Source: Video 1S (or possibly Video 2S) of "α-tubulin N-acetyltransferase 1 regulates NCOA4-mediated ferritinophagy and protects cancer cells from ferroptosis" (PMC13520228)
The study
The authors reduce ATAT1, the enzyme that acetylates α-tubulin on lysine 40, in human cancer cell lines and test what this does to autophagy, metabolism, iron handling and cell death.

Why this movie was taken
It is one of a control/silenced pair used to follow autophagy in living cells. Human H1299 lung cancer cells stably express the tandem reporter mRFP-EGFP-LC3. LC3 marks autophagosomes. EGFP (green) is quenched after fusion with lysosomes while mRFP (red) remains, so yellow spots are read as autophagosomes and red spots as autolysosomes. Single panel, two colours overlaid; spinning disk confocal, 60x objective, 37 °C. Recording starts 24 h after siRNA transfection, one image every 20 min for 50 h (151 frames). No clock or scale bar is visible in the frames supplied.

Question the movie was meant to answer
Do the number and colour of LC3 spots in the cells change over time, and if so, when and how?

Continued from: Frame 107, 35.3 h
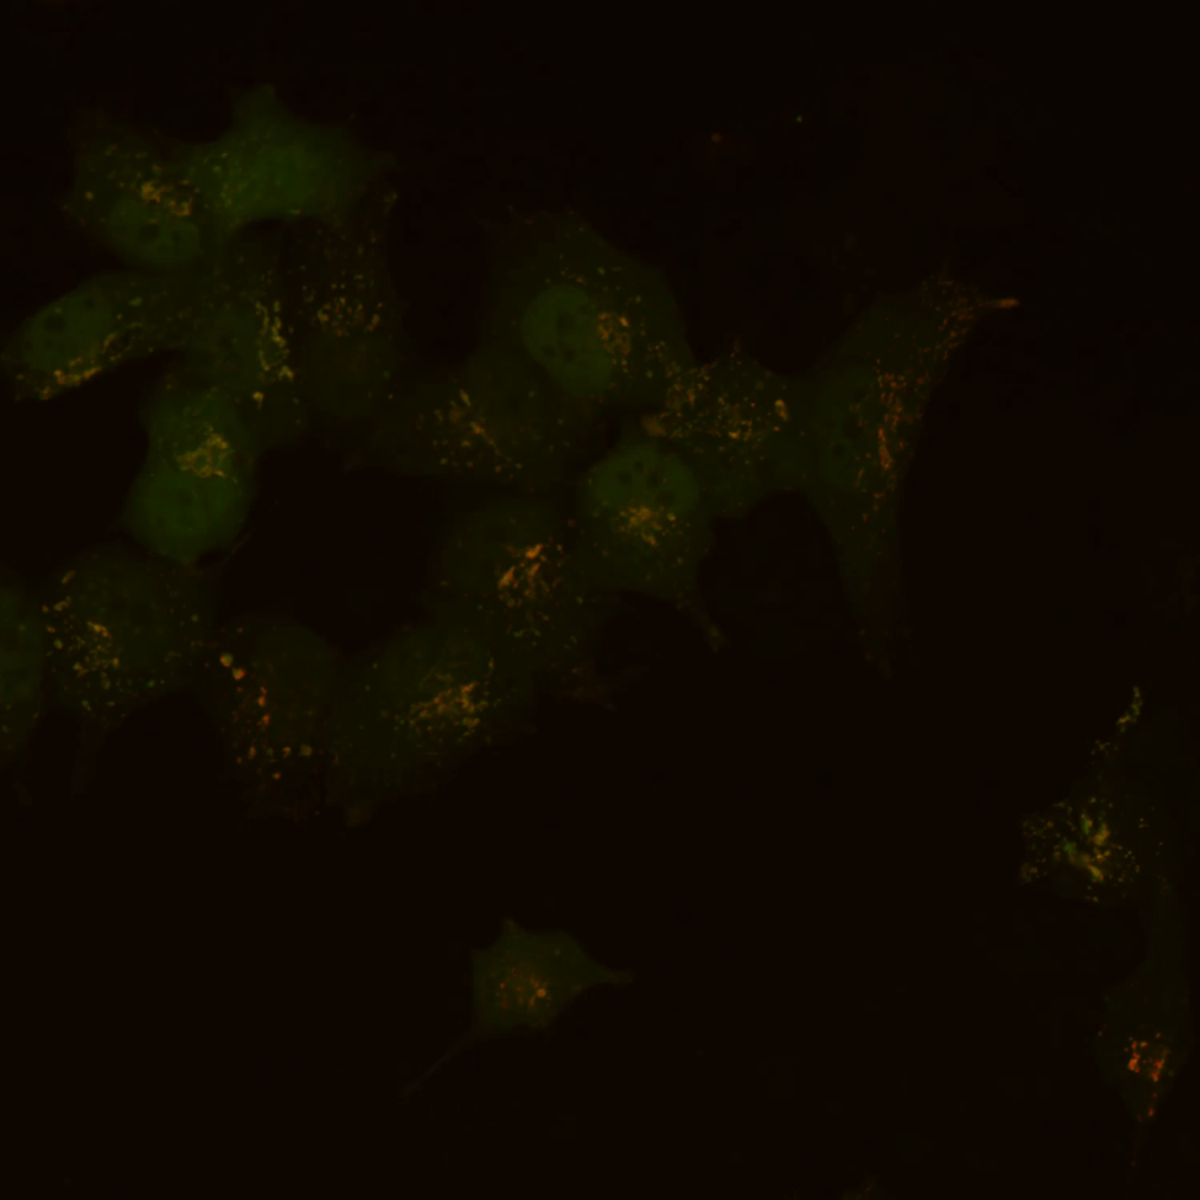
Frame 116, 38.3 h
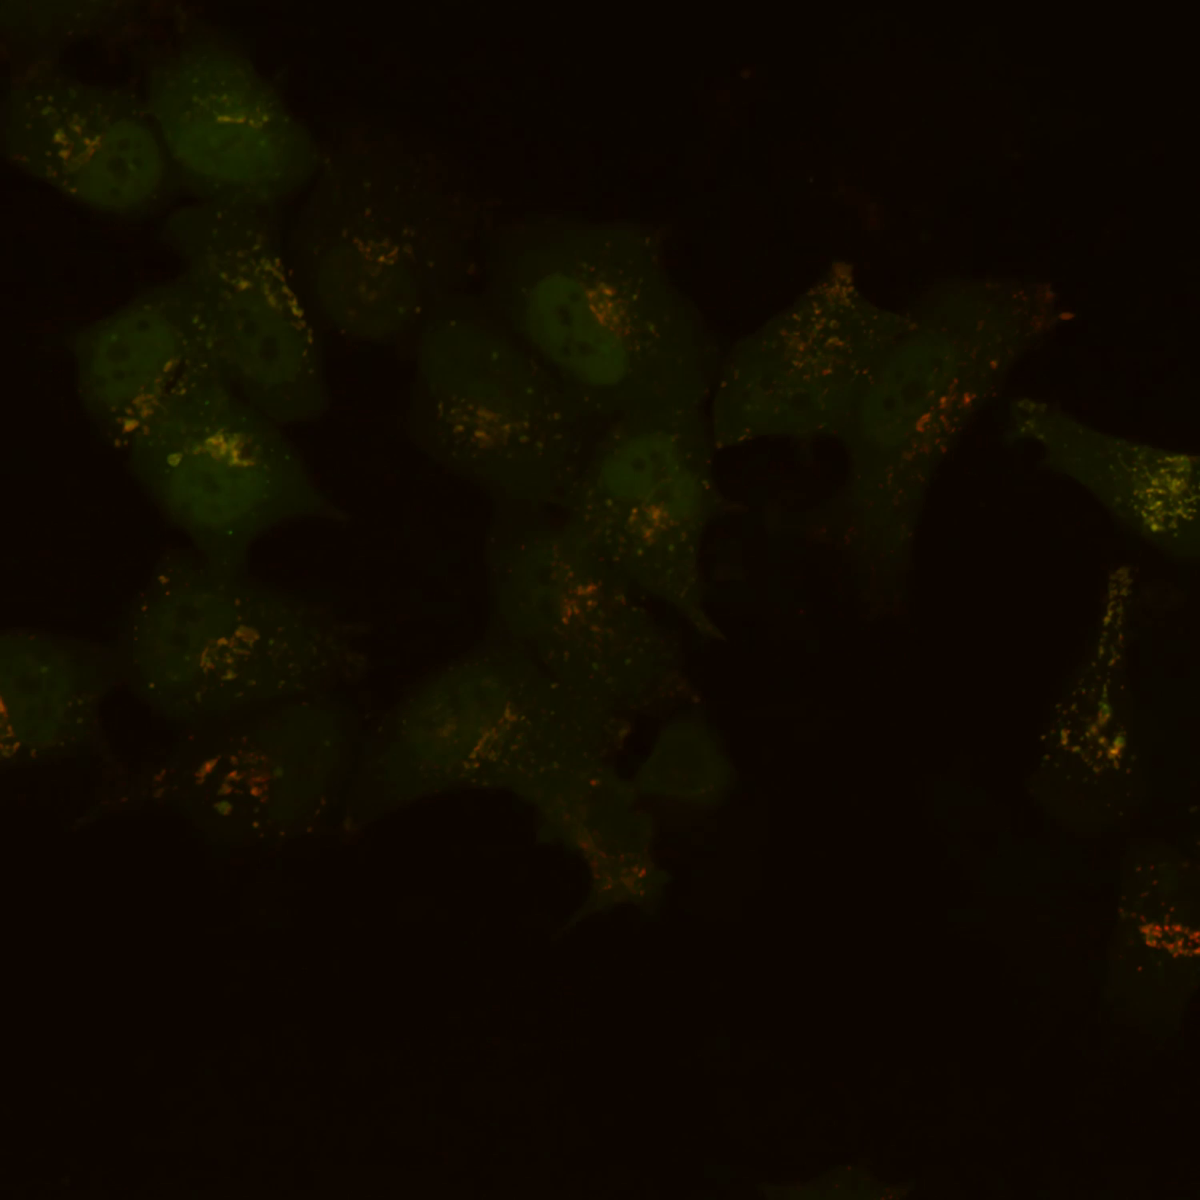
The shift toward acidified LC3 compartments continues slowly, with neighbours still at different stages. Both daughters of the metaphase cell now carry dual-signal perinuclear clusters: the upper one, previously diffuse, has a compact line of spots by 37.3-38.3 h, so its difference from its sister was at least partly delay or focus rather than lasting unequal inheritance. In the lower daughter, a new EGFP-rich body appears beside the cluster at 36.0 h, persists for over two hours, and turns dual-signal and ring-like by 38.0-38.3 h. That fits slow, partial acidification or fusion with neighbouring organelles, though focus could contribute.

Acidified organelles gather again in the lowest cell of the left group, whose scattered, mRFP-rich bodies draw together, probably by dynein transport, and a cell at the right edge packs them into a dense band. Nearby, cells entering from the right stay rich in EGFP.

The isolated cell rounds up by 36.7 h, shows two small ruffled lobes at 37.7 h, then reaches the sheet and spreads by 38.0 h. At 38.3 h a spot-poor body lies beside its mRFP-rich part, so it probably divided and shared its few spots unequally, although both parts were partly out of focus.

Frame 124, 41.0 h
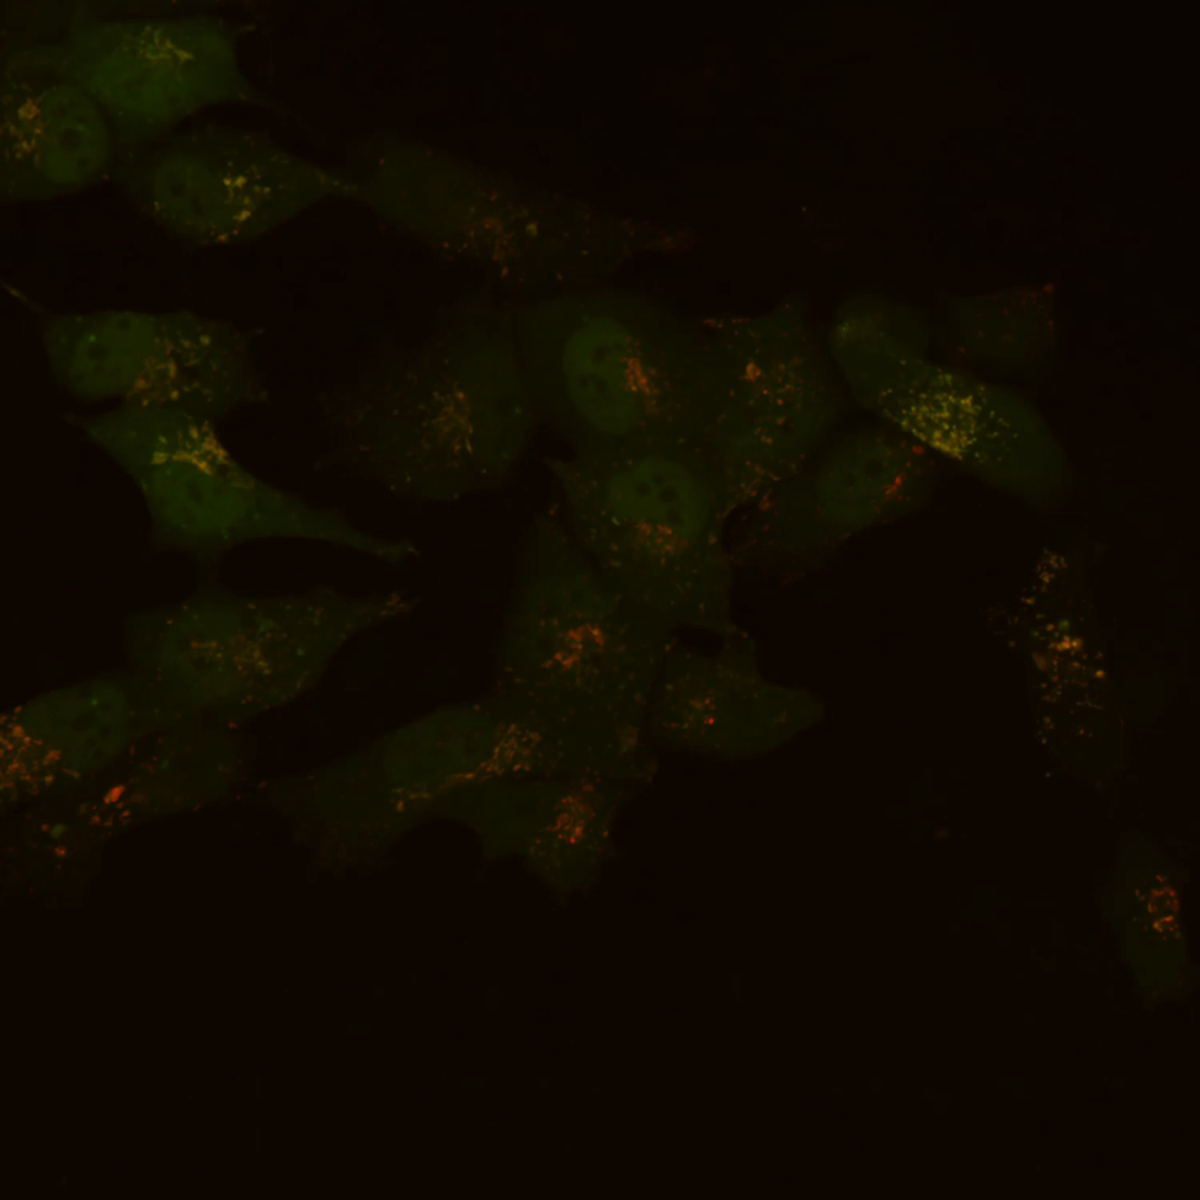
Migration brings cells with very different LC3 states into contact without making them alike. The cell entering from the right crawls onto the sheet by 39.3 h and by 41.0 h lies against a neighbour with sparse, mRFP-rich spots, yet keeps its dense, EGFP-retaining cluster. mRFP supplies about 55% of its spot signal, against about 67% in the other cells, and both values rise only slightly. The level of acidification therefore seems to be set within each cell, on top of a slow drift that the field shares. The neighbour's coarse acidic bodies thin to a short string, perhaps through dispersal, clearance or a focus shift.

The elongated cell below gathers its trailing spots into a looser, more mRFP-rich array, suggesting further maturation, but an EGFP-rich body stands out among them to 40.7 h before becoming hard to distinguish. The left group's lowest cell now holds fewer bodies, including one bright mRFP-rich one, which could reflect autolysosome fusion.

The spot-poor body spreads and by 41.0 h has its own small mRFP-rich cluster, separate from its partner's, which strengthens the case for division. Meanwhile gaps widen between the left cells and the centre. Most cells are now mRFP-rich, with a few exceptions.

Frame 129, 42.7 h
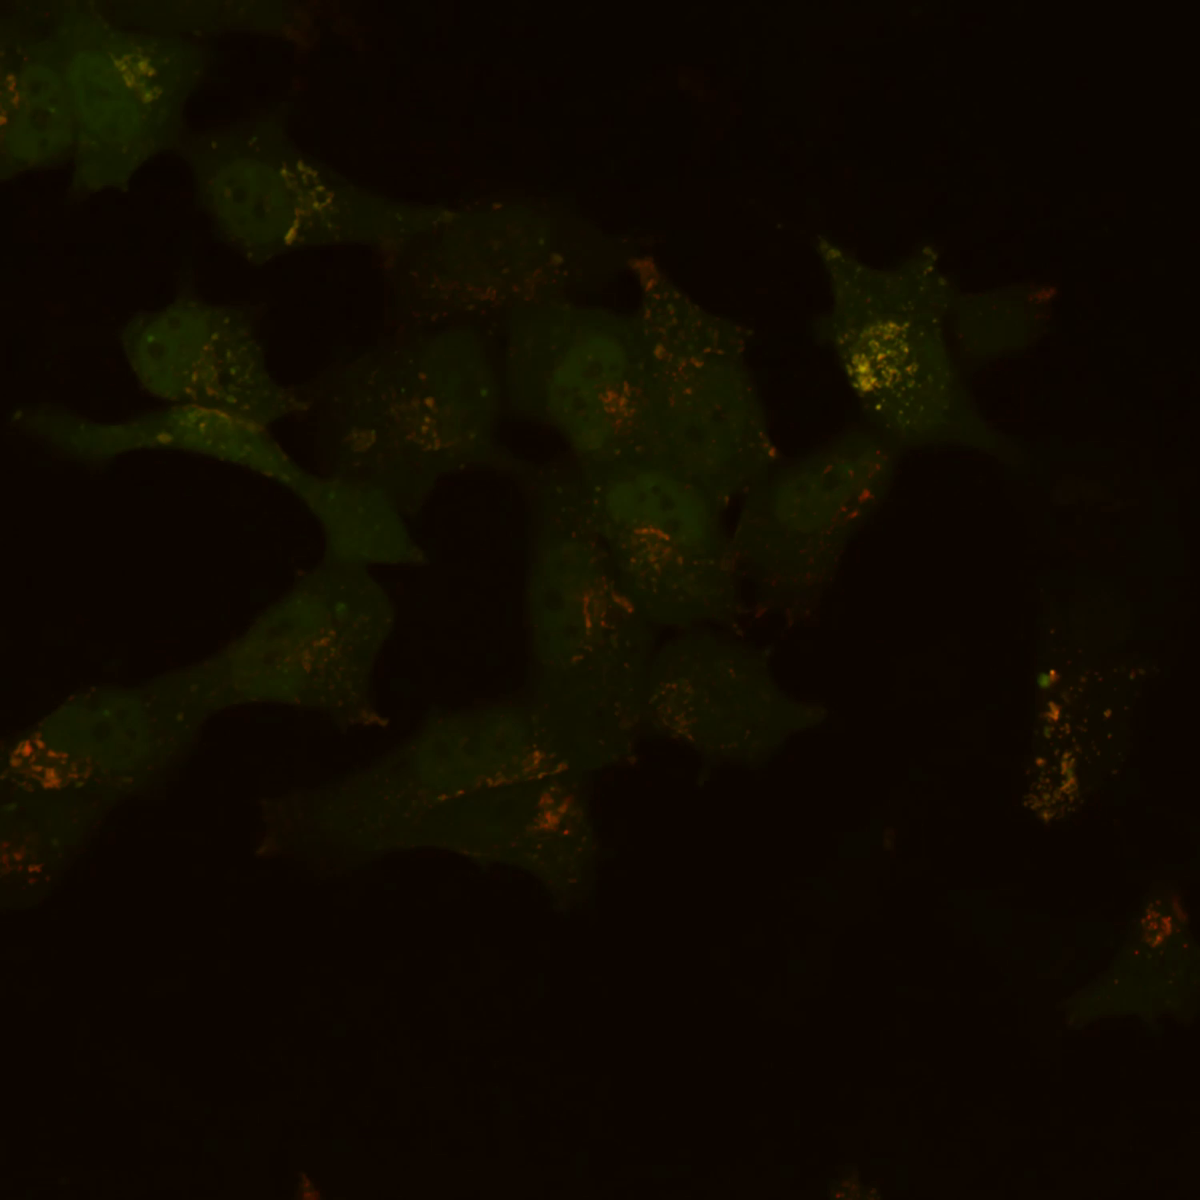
LC3 organelles keep their cell-specific state while the cells reshape around them. The EGFP-retaining cell on the sheet's edge swings upright and extends two protrusions by 42.7 h, drawing its dual-signal spots into a tighter cluster, with a few at the protrusion tips. Its neighbour below still holds a few mRFP-rich bodies, so changes in shape and contact have not reset acidification in either cell.

In the central cells, mRFP-rich clusters rearrange into short lines from about 42.0 h, probably autolysosomes aligned along microtubules, although tubules emerging from them are possible.

The elongated right-hand cell again shows an EGFP-rich body from 41.3 to 42.7 h. Its earlier disappearance was therefore probably a focus change rather than maturation, if this is the same body. Acidic spots meanwhile crowd toward this cell's lower end.

On the left, one cell stretches thin, spreading its compact cluster along its body, and reaches the cell below, partly reversing the earlier separation from the centre.

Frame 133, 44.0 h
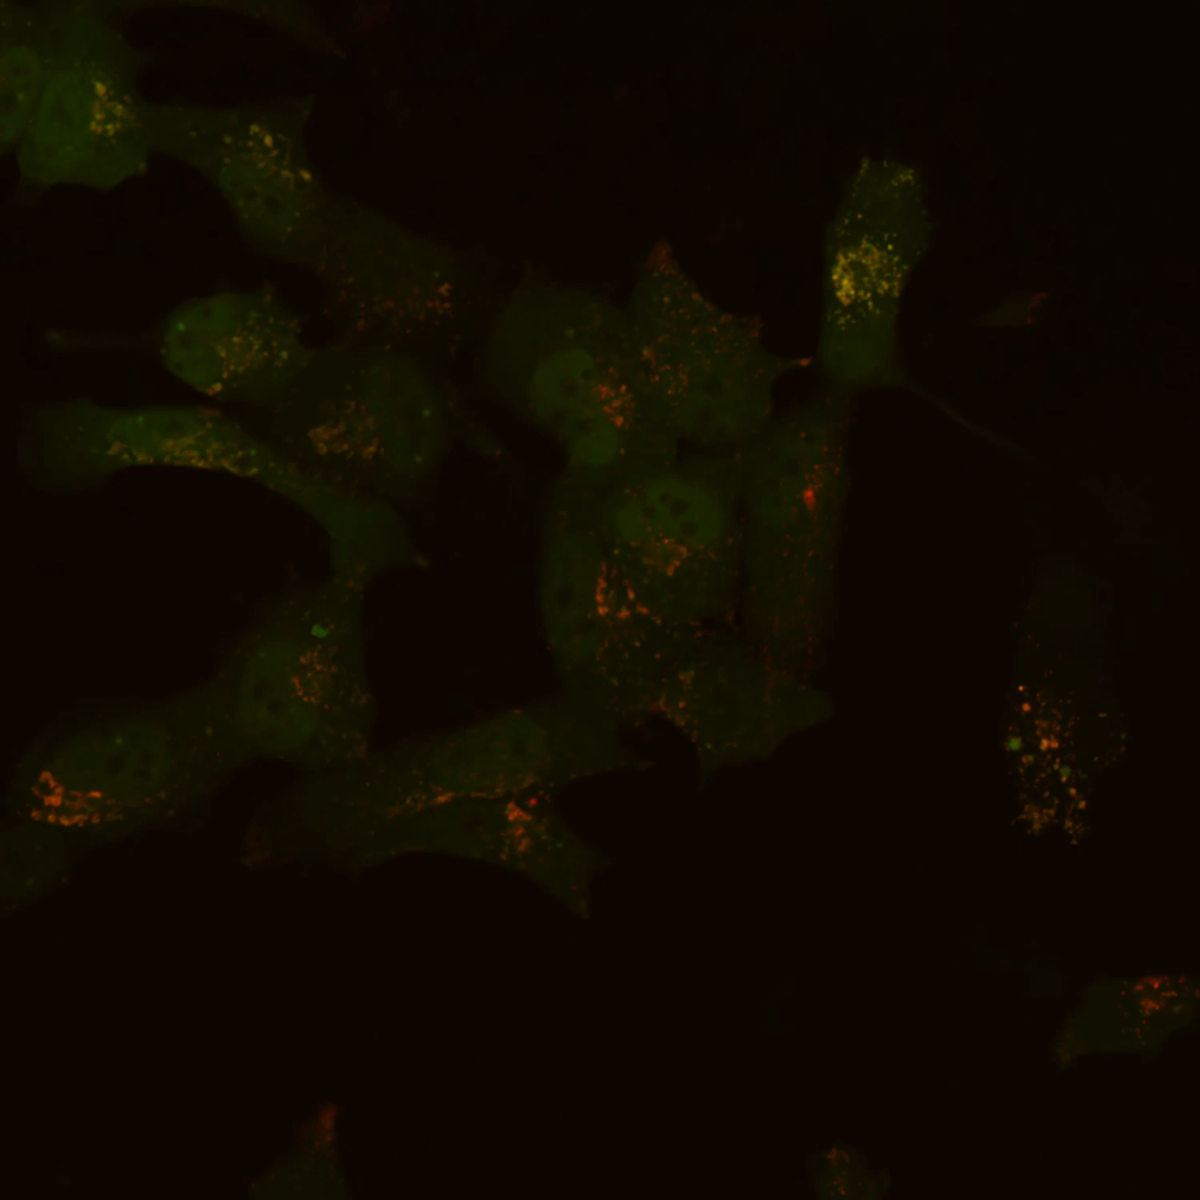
Autophagosome maturation still differs between cells, while organelle positions follow each cell's changing shape. The EGFP-retaining cell crawls away from the sheet, narrows, and by 44.0 h has replaced its two-pronged front with a blunt one and drawn out a thin trailing fibre. Its dense dual-signal cluster lies ahead of the clearer region that probably holds the nucleus, consistent with a centrosome facing the direction of travel, and shifts only marginally toward mRFP.

Its neighbour elongates too. There, mRFP-rich bodies fade at 43.0 h, return as a line at 43.3 h and shorten to one focus by 44.0 h. Such rapid return favours movement or focus over the clearance I considered earlier. Central autolysosomes likewise switch between lines and loose clusters within 20-40 min, so their alignment is transient.

An EGFP-rich body, faintly visible since about 41.3 h, becomes prominent in the left group's middle cell from 43.0 h and persists beside acidic spots. The right-hand cell also still has one, with a possible second, so incompletely acidified or aggregated LC3 remains. Even so, mRFP now supplies nearly 70% of the field's spot signal, so acidified compartments predominate.

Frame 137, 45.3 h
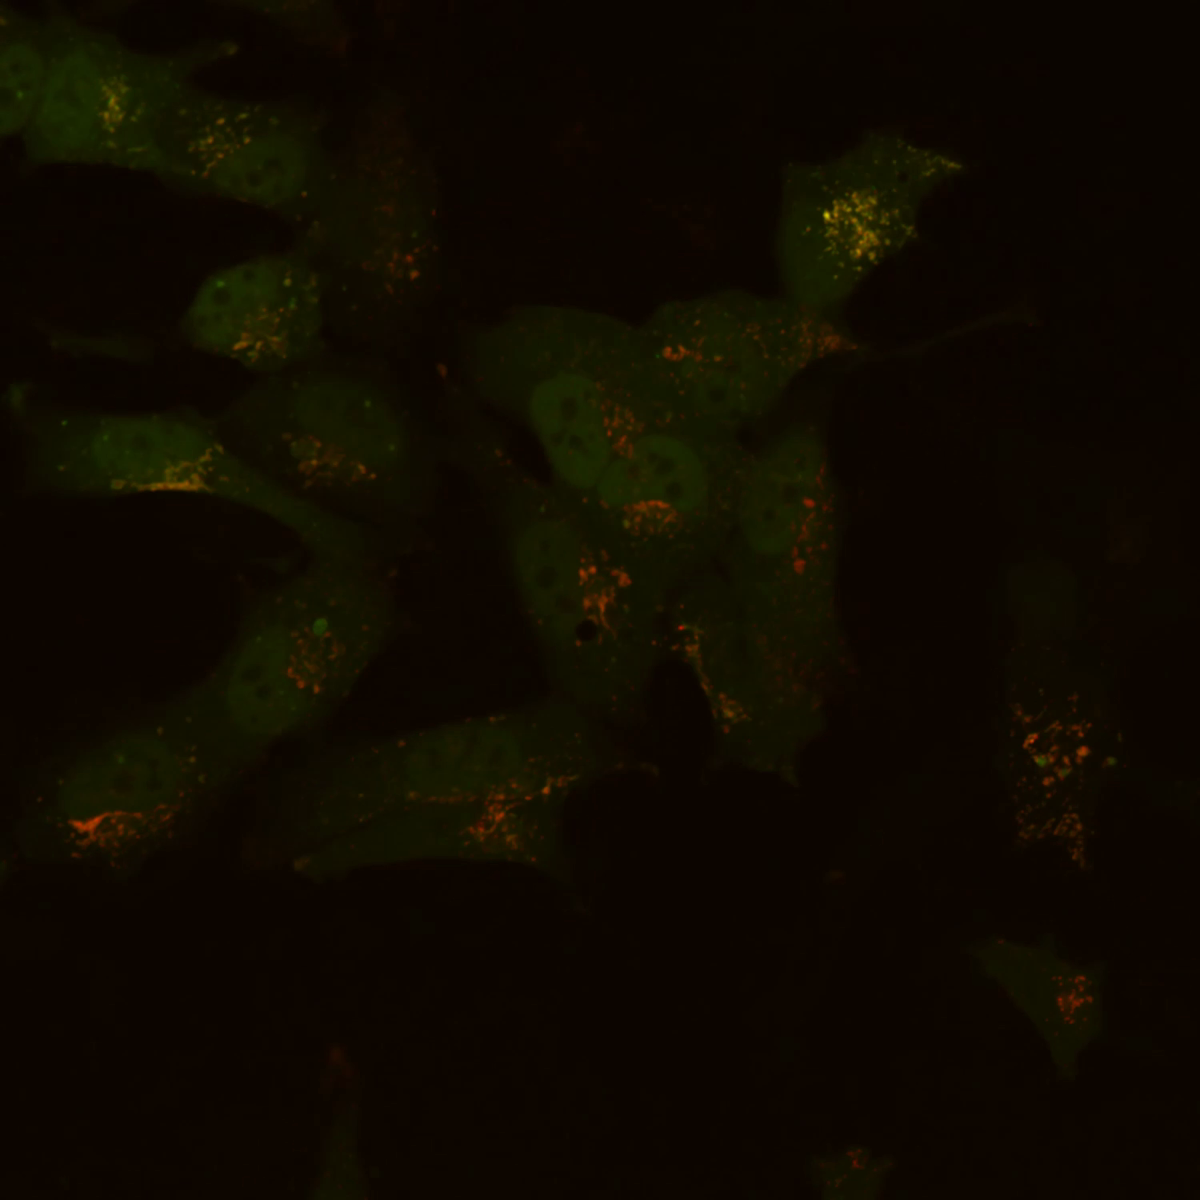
LC3 organelles are being repositioned as cells repolarise, without any shared change in maturation. The EGFP-retaining cell stops travelling as a narrow column: from 44.7 h its front fans out, and by 45.3 h it leans to one side with a pointed protrusion. Its dual-signal cluster stays dense. The sheet cell beneath it loses its upper spike by about 44.7 h and extends under this neighbour instead, with mRFP-rich spots filling the new protrusion. This suggests that acidified organelles can be carried outward, perhaps by kinesin, as well as held centrally.

The right-hand neighbour's single mRFP-rich focus opens into a string by 44.3 h and stays that way, so the earlier focus was clustering rather than irreversible fusion.

In the isolated right-hand cell, spots become coarser and more mRFP-rich, while its EGFP-rich bodies flicker and look weaker; maturation is possible, but focus could explain it. The left group's EGFP-rich body persists. A dark vacuole-like space beside one central cluster appears only at 45.3 h, so its nature is unresolved.

